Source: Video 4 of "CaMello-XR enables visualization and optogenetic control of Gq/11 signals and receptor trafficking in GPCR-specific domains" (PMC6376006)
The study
The authors build light-activated Gq/11-coupled receptors that also report calcium, and test them in HEK cells, rat brain slice cultures and mouse brain. CaMello is mouse melanopsin with mCherry in an intracellular loop and the calcium sensor GCaMP6m at its C-terminus. CaMello-5HT2A also carries the C-terminal tail of the human serotonin 5-HT2A receptor, added to target it to that receptor's domains.

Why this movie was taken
It is part of a set comparing calcium signals from CaMello, CaMello-5HT2A and the 5-HT2A receptor itself. It shows a neuron in an organotypic culture of rat visual cortex, transfected with CaMello-5HT2A (label in the frames). Green is GCaMP6m, brighter when calcium rises; mCherry is not shown. The same 476 + 495 nm laser light activates the receptor and excites the sensor throughout. CNQX and TTX are present to block network activity. Single panel, confocal, about 0.5 s between images, recorded for 90 s; no clock or scale bar in the frames.

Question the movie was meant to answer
Does calcium in the neuron change during illumination, and if so where, when and for how long?

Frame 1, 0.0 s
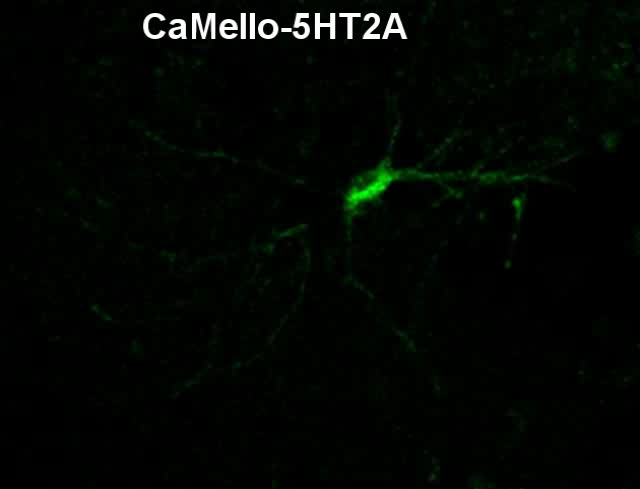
The neuron carries a light switch and a calcium reporter in one membrane protein. Light activates the melanopsin part, which should couple to Gq/11. In other cells this turns on phospholipase C, which makes IP3, and IP3 opens receptors on the endoplasmic reticulum so that stored calcium enters the cytosol. GCaMP6m on the receptor's tail reports calcium close to that receptor, wherever it sits in the cell. CNQX blocks AMPA/kainate input and TTX blocks sodium spikes, so a rise would more likely come from the cell's own signalling than from network firing. The movie tests whether, where and for how long calcium rises.

At the start of the recording, the GCaMP6m signal is strongest in the cell body, continues into a thick, branching dendrite, probably the apical one of a pyramidal cell, and is weak in thinner processes. Those on the far side converge toward the cell body but fade out before it, either because the connecting parts are too dim at resting calcium or because they lie outside the optical section. The signal reflects both receptor amount and calcium, so the bright soma may simply hold more protein, some perhaps still in the ER or Golgi. Because the imaging light also activates the receptor, this is the earliest available reference, not a true dark baseline.

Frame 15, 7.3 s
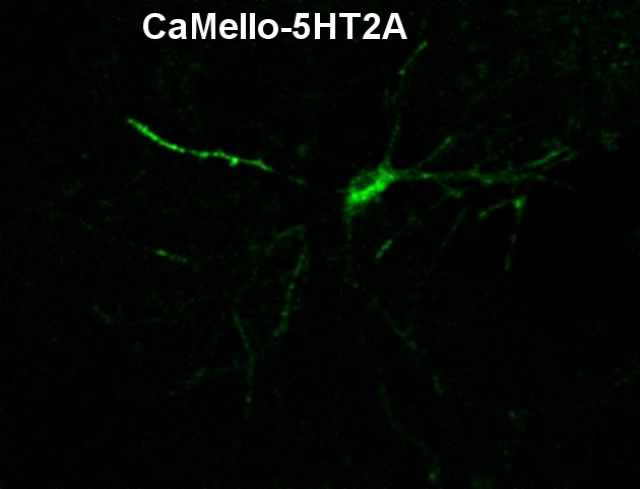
The neuron begins its calcium response in its thin dendrites, not in its cell body. GCaMP6m stays near its starting level for about 4.5 s, a lag that fits the steps from Gq/11 to IP3 better than an ion channel opened directly by light. The first site is a spot far out on the thin dendrite that leaves the soma beside the thick one: it brightens severalfold at 4.7 s, and half a second later the rise has reached a stretch further out. The first strong wave follows in a far-side dendrite. Its outer end brightens from about 5.7 s, and by 7.3 s the rise covers most of its visible length, advancing toward the soma. Short stretches of several basal dendrites, of a branch below the soma and of an outer daughter of the thick dendrite also light up, so the response starts at several separate sites.

The soma and the trunk of the thick dendrite show no comparable rise, so their brightness so far reflects mostly protein amount. Thin dendrites may respond first because they have much membrane, hence receptor, around little cytosol. The advancing edge suggests a regenerative wave, with released calcium helping neighbouring IP3 receptors open. Calcium entry through voltage-gated channels, which TTX does not block, could contribute, but a dendritic spike would normally spread much faster.

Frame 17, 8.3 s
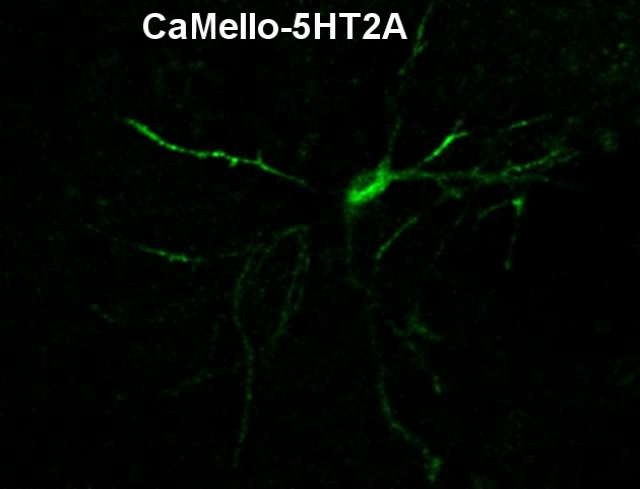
The neuron is now recruiting more thin dendrites, and in each clear case calcium rises first in an outer stretch and then spreads toward the soma. In a short branch beside the thick dendrite, GCaMP6m brightens near the tip by 7.8 s and along much of its inner length by 8.3 s. In a separate branch below the soma, the front moves inward by most of a soma length in a second. In one outer daughter of the thick dendrite the rise also creeps inward and has nearly reached the fork. The front in the far-side dendrite is most of the way along, but its innermost visible stretch is still at rest. Fronts this slow support the regenerative-release idea, probably IP3 receptors sensitised by nearby calcium, and argue against a spike sweeping the tree.

The branches start at different times under the same light, so each probably reaches its release threshold on its own, depending on receptor density, IP3 and ER content. Longer basal dendrites also emerge faintly, while one of their neighbours already fades after a response of its own that peaked near 7 s, so a local release can be over within about two seconds. The soma and the trunk of the thick dendrite still show no clear rise, so the waves have not visibly invaded them.

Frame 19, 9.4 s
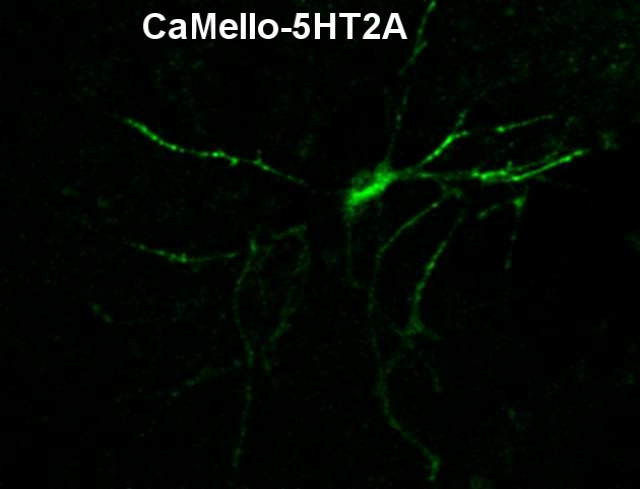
The calcium response has now reached the thick dendrite by way of one of its outer daughters. There the GCaMP6m rise, which began well out on the branch, arrives at the fork by 8.8 s. By 9.4 s a second daughter lights up almost to its tip within a single image, while the rise also reaches a little inward along the trunk. The fork therefore works as a junction: a wave arriving from one thin branch spills outward into its neighbour as well as toward the soma. In hippocampal pyramidal cells, synaptically evoked calcium waves are reported to start at branch points of the apical trunk (PMC6394607); here the fork amplifies a wave that came from further out, perhaps because ER and IP3 from several branches meet there.

Elsewhere the inward waves continue. Below the thick dendrite, a front leaves another fork and climbs the stem by about a soma length in half a second to a second, a speed still compatible with regenerative IP3-receptor release. The outer end of the far-side dendrite already appears dimmer, suggesting that calcium is being pumped away or release is closing although the light stays on. The inner thick dendrite and soma show no clear rise.

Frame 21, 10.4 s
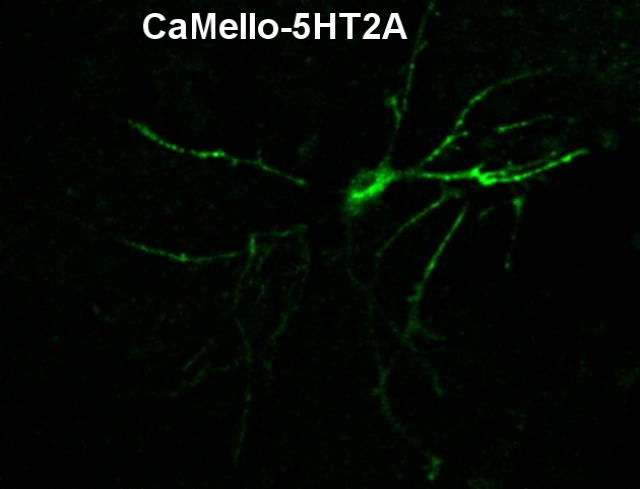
The calcium wave is now travelling down the thick dendrite toward the cell body. GCaMP6m is brightest at the fork, and from there the rise extends inward in two steps, covering roughly a soma length in a second. By 10.4 s it fills most of the stem, but the last short stretch beside the soma stays dimmer and the soma itself shows no clear rise. The larger volume there probably dilutes IP3 and calcium, so release may be slower to ignite.

Calcium also spreads outward: beside the thick dendrite, a long sister of the branch that fired earlier brightens first near their junction, then along part of its length by 10.4 s. The waves therefore probably run into whatever excitable membrane and ER lies ahead, rather than always toward the soma, while the earlier branch is already dimming.

The thin dendrite that leaves the soma beside the thick one now joins strongly: a small side process on it lights up by 10.4 s and the shaft just inside it is already rising. This is a separate release from the early spot further out, which has faded, so one dendrite can ignite at more than one site.

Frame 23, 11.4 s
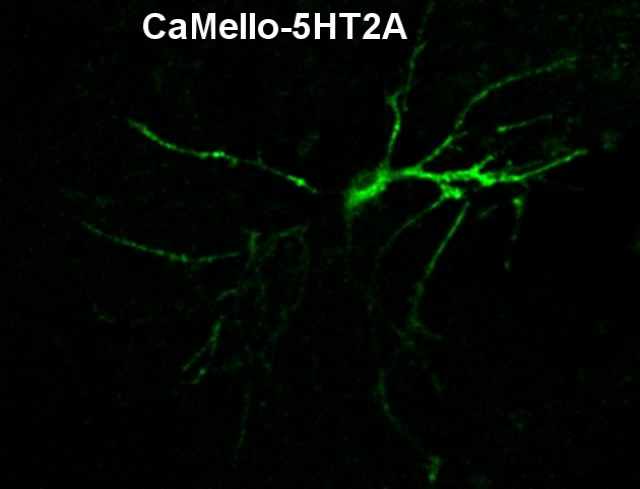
The calcium wave in the thick dendrite has now closed the gap to the cell body, and a second front converges on the same place. The GCaMP6m rise advances along the dim last stretch at 10.9 s and joins the stem to the soma by 11.4 s. The thin dendrite leaving the soma beside it brightens progressively inward until it nears the soma. The soma shows no clear rise, so its larger volume may hold release below threshold. In hippocampal neurons such waves also fail at the soma, where low surface area per volume dilutes IP3 and calcium (PMC6394607).

Other fronts meet just below the stem. The two branches that descend from there carried their inward waves to their inner ends by 10.4 to 10.9 s, and the swollen junction they reach then rises about fivefold by 11.4 s, about a second after the stem beside it. Calcium probably arrives there from both sides. On the far side, the innermost visible stretch of the far-side dendrite ignites too, so that wave has run its whole visible length.

Meanwhile the outer daughter branches are dimming as the stem stays bright. The response is therefore a moving band: in each stretch, release probably gives way to pumping and IP3-receptor inactivation within seconds, despite continuous light.

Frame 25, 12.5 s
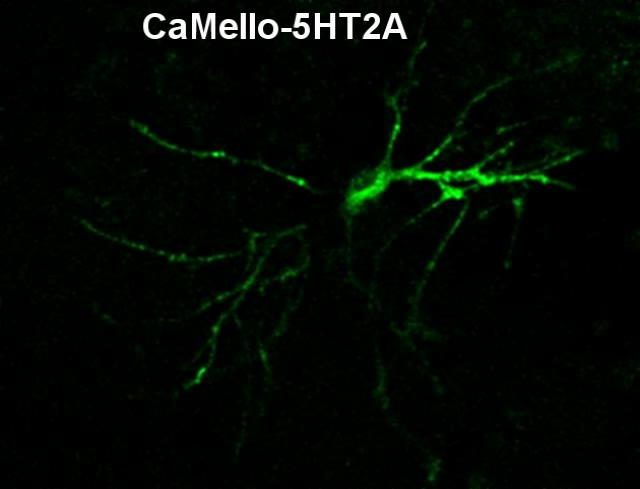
The calcium wave is now spreading outward from the thick dendrite into branches that had not yet responded. GCaMP6m rises in a third daughter beyond the fork, partway along it at 12.0 s and close to its tip by 12.5 s, while the two daughters that fired earlier dim. A short side branch at the fork also begins to fill outward. This supports the idea that the wave enters whatever excitable ER lies ahead, while recently active branches clear calcium or become refractory.

In the basal tree, one dendrite brightens near its outer end by 12.0 s, then along much of its inward length by 12.5 s, probably from a separate release site. Neighbouring structures that are not part of the responding branches stay at their resting level, so this is release in particular dendrites rather than a change across the tissue.

The stem stays bright and the swollen junction below it reaches its peak, but the soma shows no clear rise, so the arriving fronts have not visibly triggered release there.

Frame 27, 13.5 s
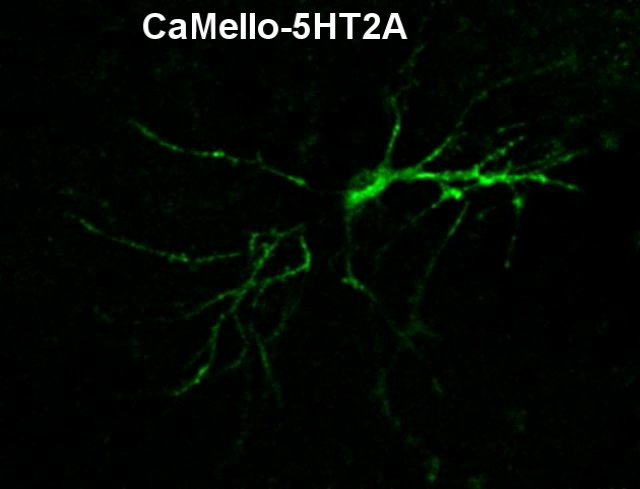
The neuron now shows its clearest new calcium rise in the basal tree, while several dendrites that responded earlier are recovering. In a basal dendrite with a sharp bend, GCaMP6m strengthens along the outer limb up to the bend by 13.0 s, then around it and along the inner limb by 13.5 s. This order fits another wave fed by local calcium release, travelling inward well after the first dendrites fired. The thin dendrite below the soma ignites too: its kink brightens sharply by 13.5 s, and the rise is just starting up the stretch that leads back to the cell body. Here the wave begins partway along a dendrite rather than near its tip.

The branch descending below the thick dendrite and the oblique branch near the soma dim, and the thick stem's innermost stretch has fallen by about a third from its peak. Clearance is probably overtaking release there despite continuous light. The soma still shows no clear rise, so the front that reached its edge from the thick dendrite has died out there.

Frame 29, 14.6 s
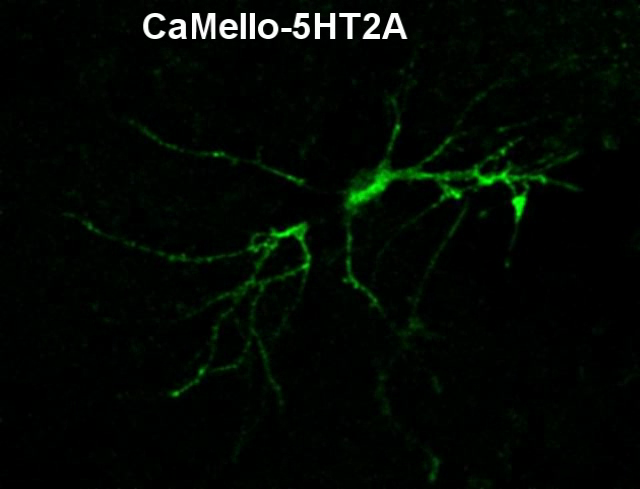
The calcium response has now reached the place where several basal dendrites converge near the soma. GCaMP6m brightens at the inner end of the bent dendrite by 14.0 s, then most strongly there and along the adjoining stretch leading back toward the other branches by 14.6 s. This order suggests that the inward wave arrived at a junction and began entering a neighbouring branch, probably because IP3 and calcium from several dendrites add up there. The missing link to the soma still hides whether the wave continues inward.

From the thick dendrite's fork, calcium now passes into a short side branch: the stretch next to the fork brightens first, by 13.5 to 14.0 s, and the swelling it leads to flares sharply by 14.6 s. The swelling is therefore probably set off by the wave reaching it from the fork rather than by release of its own.

The dendrite below the soma spreads calcium both ways from its kink: outward along the next limb, and inward until its base beside the soma brightens by 14.6 s. The thick stem and oblique branch keep recovering, and the soma shows no clear rise.

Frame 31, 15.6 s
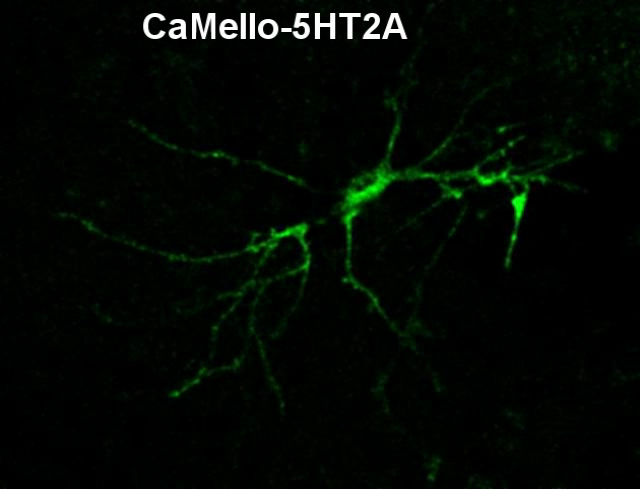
Two calcium waves now reach the lower pole of the cell body. In the dendrite below the soma the GCaMP6m rise climbs from the base to the adjoining edge of the soma, which about doubles by 15.6 s. From the basal convergence another front moves inward: the dark gap between it and the soma lights up as a short segment at 15.1 s and brightens close to the soma by 15.6 s. The convergence is thus connected to the cell body, and its wave did not stop at the junction. The rest of the soma stays level; its darker centre, probably the nucleus, fits a membrane-bound sensor kept out of it.

The swelling beyond the thick dendrite's fork passes calcium on into the thin process it carries. GCaMP6m rises in the stretch next to the swelling by 15.1 s, and by 15.6 s the front is close to the tip, covering about a soma length in a second, probably as calcium-sensitised IP3 receptors relay release.

The outer limb of the dendrite below the soma strengthens beyond the kink. The descending and oblique branches and the inner thick stem keep dimming, so recovery continues under constant light.

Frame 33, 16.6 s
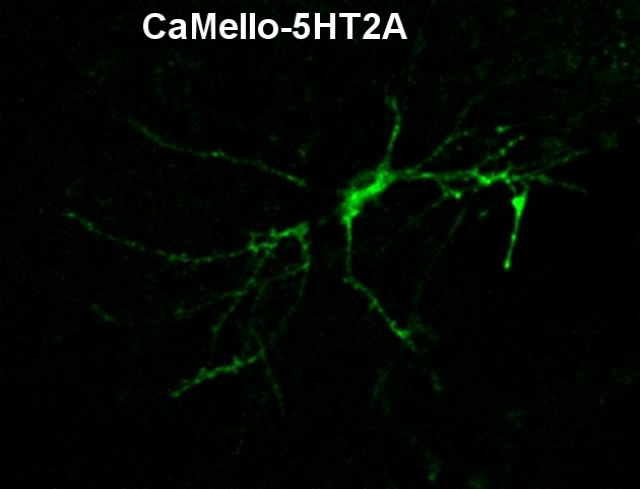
Calcium has now invaded the lower pole of the cell body, the only part of the soma to respond. GCaMP6m there climbs to about 2.5 times its resting level by 16.6 s, where the dendrite below the soma and the link from the basal convergence both arrive, while the main soma and its nuclear region stay within a few percent of rest. The wave therefore enters the soma but dies within a fraction of its length, as expected if a larger volume dilutes IP3 and calcium below the threshold for regenerative release.

Two other waves still advance. In the dendrite below the soma, the rise moves outward from the kink and reaches the next fork, brightest there by 16.6 s. In the basal tree, an outer segment brightens and extends inward by 16.6 s until it meets a neighbouring dendrite. This late front suggests that each branch crosses its own release threshold.

Beyond the thick dendrite's fork, the tip of the side process becomes a distinct bright end spot by 16.1 s. Calcium probably accumulates at the closed end. The bent dendrite and convergence dim within about two seconds of their peak, so release there is brief.

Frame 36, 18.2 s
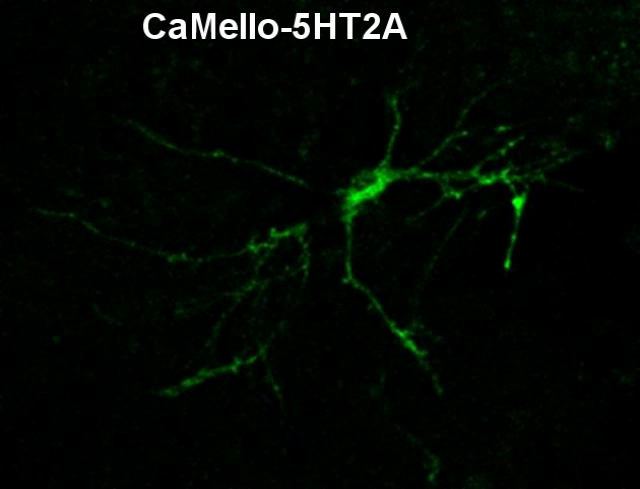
The cell body's lower pole is already recovering: GCaMP6m there starts falling after 17 s and is close to rest by 18.2 s, so the invasion lasted about two to three seconds and never reached the main soma. At the neighbouring edge a short stub, where the far-side dendrite should join, brightens from 17 s, so calcium may be leaving the pole into that dendrite.

In the dendrite below the soma the wave passes the fork and runs outward. The rise extends just beyond the fork by 17.7 s and by 18.2 s links to a thinner outer stretch that was only faint before, while the base near the soma dims. That fits a relay of IP3-receptor release followed by clearance, and shows that the fork did not stop the wave.

Two early responders fire a second time: the short oblique branch and the thin dendrite beside the thick one both brighten again near 17 to 18 s, roughly 6 to 9 s after their first peaks. Their stores and IP3 receptors must recover within that time.

In the basal tree, the late-responding segment stays bright and lengthens toward its tip, so calcium spreads both ways from its starting site. The side process stays bright to its tip.

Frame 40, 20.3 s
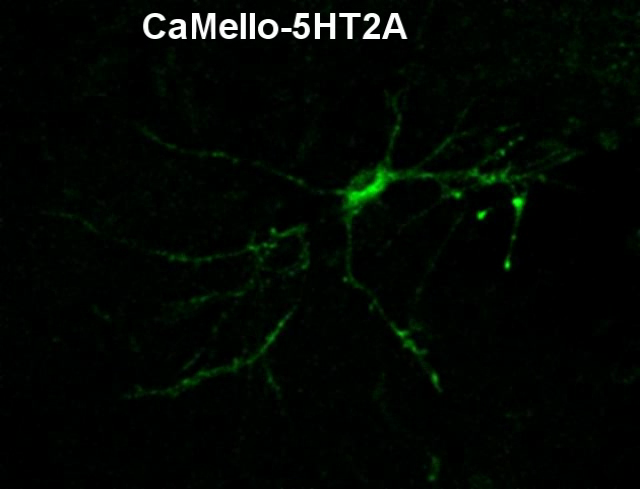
The neuron ignites a new local calcium hotspot while several slower waves run on. Between the thick dendrite and its side process, a faint stub becomes a compact, bright GCaMP6m spot within half a second at 18.7 s and stays bright. It is probably a swelling on a small branch with its own release site. The side process now dims along its shaft but stays bright at its swelling and tip, as if clearance is slower in both.

Below the soma, the wave reaches the outer stretch beyond the fork, which brightens near its end from 19.2 s. In the basal tree, the late-responding dendrite carries calcium inward past its bend by 19.8 s and more strongly by 20.3 s, as its far end also lengthens. This supports spread both ways.

Calcium also creeps from the cell body's edge into the base of the far-side dendrite. The stub at the soma brightens first, and the once-dark link beyond it rises step by step outward until it nearly meets the dendrite's visible inner end at 20.3 s. This front runs away from the soma, in the opposite direction to that dendrite's first wave and far more slowly, perhaps because the stretch ahead has only recently released its stores. The lower pole is back near rest and the main soma shows no rise.

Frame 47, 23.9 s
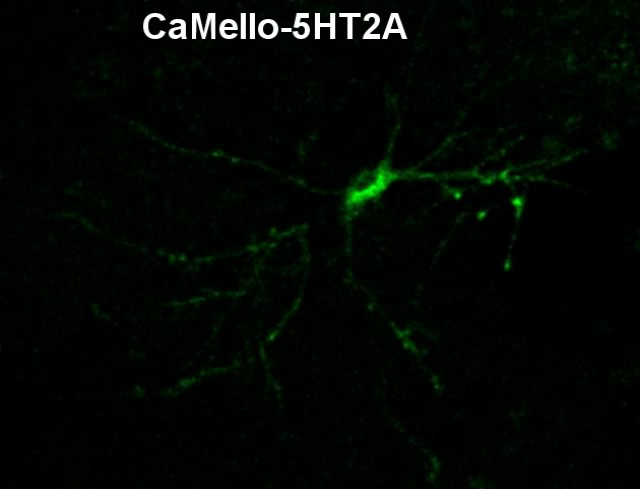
The neuron is now mostly clearing calcium, and its last strong waves fade. The slow outward wave in the base of the far-side dendrite peaks near 21.3 s, when the link to the soma stands out several times above rest, reaches the dendrite's visible inner end by 21.8 s and then dims without re-igniting the rest of that dendrite. Its outer stretches may still be refractory.

In the late-responding basal dendrite, the GCaMP6m signal travels up the inner limb, peaks there near 21.3 s and weakly enters the next stretch toward the basal convergence, while the outer limb thins. By 23.9 s the inner limb is near rest, with a bright point left at the bend. The wave therefore weakened before it reached the junction, which had itself responded several seconds earlier.

The dendrite below the soma dims too, including its outer stretch. Pumps and IP3-receptor inactivation, perhaps with partly emptied ER or a desensitising receptor, probably outweigh release under unchanged light, though bleaching could add some loss. The compact spot and the side process's swelling and tip weaken but still outlast their surroundings. The main soma stays steady, with no sign of delayed release.

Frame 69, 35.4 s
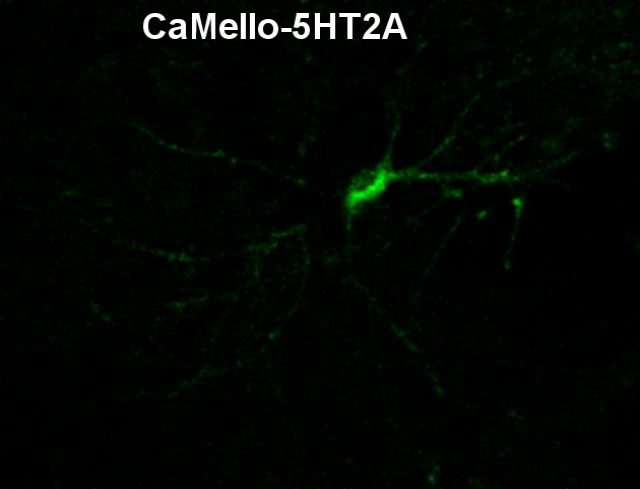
The neuron settles toward baseline while still illuminated, interrupted by several brief, local GCaMP6m rises in dendrites that had responded early. A distal stretch of the oblique dendrite brightens from about 26 s. An outer stretch of the far-side dendrite flares from about 28 s, reaches a little further inward by 30 s and has largely faded by 33 s. Two spots far out on the thin dendrite beside the thick one follow at 30 to 31 s, the inner of them where the first response began, and a stretch of the branch descending below the thick dendrite brightens at 31 s. The far-side and descending flares come a little over 20 s after those branches' first responses, so their IP3 receptors and ER stores have probably recovered enough to release again. None develops into a wave as widespread as before, perhaps because IP3 is lower or stores are only partly refilled.

Elsewhere clearance dominates, but not evenly: a stretch of the long basal dendrite and the bright point at the late dendrite's bend stay raised to about 30 s or beyond, while the dendrite below the soma and the side process's tip fade. The soma keeps its brightness, which argues against bleaching as the main cause of the dendritic decline and still gives no sign of somatic release.

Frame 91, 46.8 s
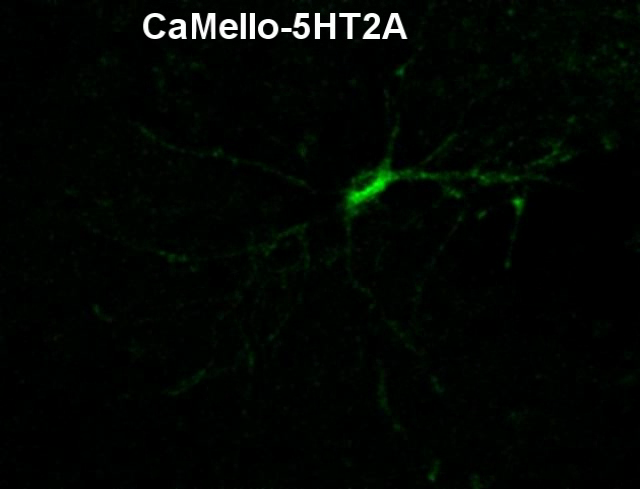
The neuron stays mostly near baseline under unchanged light, with small, brief calcium rises that flare one after another in separate thin dendrites. The outer end of the branch below the thick dendrite that lies nearest the soma brightens at 39 s and is fading by 42 s, over 30 s after its first response. The outer part of the descending branch beside it then rises from about 42 s, peaks near 43 s and has faded by 46 s, beyond the stretch that flared near 31 s. A spot far out on the thin dendrite beside the thick one also flares again near 39 s. This scatter suggests that low IP3 still triggers local release, but too little calcium or refilled ER is available to relay it far.

Fainter stretches in the basal tree and beyond the dendrite below the soma rise from 43 to 45 s, and an outer stretch of one daughter of the thick dendrite, the one that carried the first wave into the fork, ignites at about 46 s.

The soma, thick stem and side-process swelling hold steady. The swelling is back close to the brightness it had at the start, so its lasting signal probably reflects more receptor-sensor or volume there.

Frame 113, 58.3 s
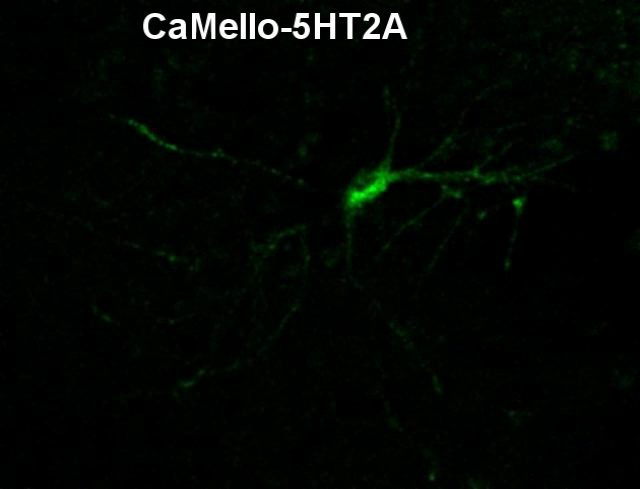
The neuron now fires a third calcium response in its far-side dendrite, so release there is recurring under constant light. GCaMP6m rises at two spots of the outer stretch from about 53 s, fills the part between them by 54.6 s and spreads outward to the tip by 56 s, then dims by 58.3 s. No front reaches the inner half. Onsets near 6, 28 and 53 s are 22 to 25 s apart. This suggests a slow local oscillator, probably paced by ER refilling and recovery of IP3 receptors while the receptor keeps signalling; three events cannot prove regularity.

Three other thin branches show short inward waves. In the outer daughter of the thick dendrite, the rise moves from its outer stretch toward the fork by 48.9 s but fades before it. In the oblique dendrite above the thick stem, a distal stretch rises at 48.9 s, extends toward the soma by 51 s and fades by 53 s. In the branch below the stem nearest the soma, which last flared at 39 s, the outer end brightens at 53.6 s and the rise moves toward the thick dendrite by 56.7 s before weakening. Release can therefore still relay locally. The thick stem and soma show no clear rise.

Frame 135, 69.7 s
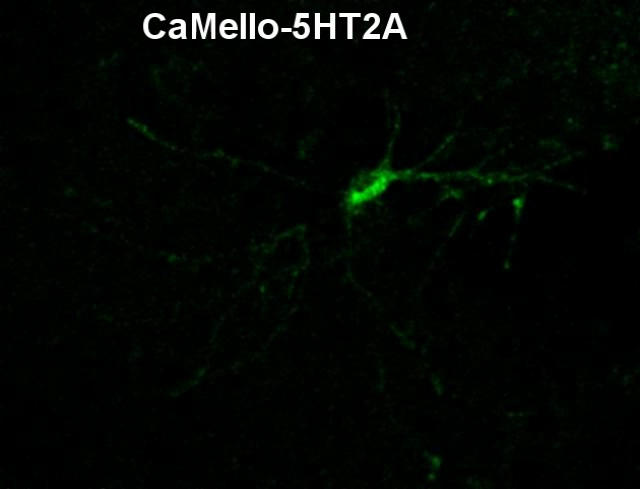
The neuron spends most of this interval clearing calcium, then releases it again in small, separate patches of thin dendrite. In the far-side dendrite the third response decays, after a short inner patch flares alone at 59 s, but GCaMP6m never quite settles at the outer tip. Near 64 to 67 s the outer stretch rises again, about half as strongly as before. This fourth release comes only about 13 s after the third began, so the earlier spacing of over 20 s is not a fixed rhythm. The branch below the thick dendrite nearest the soma falls back by about 62 s.

Its outer neighbour then brightens weakly over a short stretch at 67.6 s, and by 69.7 s the bright stretch lies closer to the thick dendrite. This looks like another brief inward relay, with each patch of ER probably releasing once it has refilled and its IP3 receptors have recovered. Near the basal convergence, a short segment rises at 67 to 68 s and is weaker two seconds later. The outer tip of the thick dendrite's third daughter flares at 67.6 s, and the compact spot by the side process strengthens about twofold from 68 s.

The soma and thick stem show no clear rise, so late signalling still stays confined to thin branches under constant light.

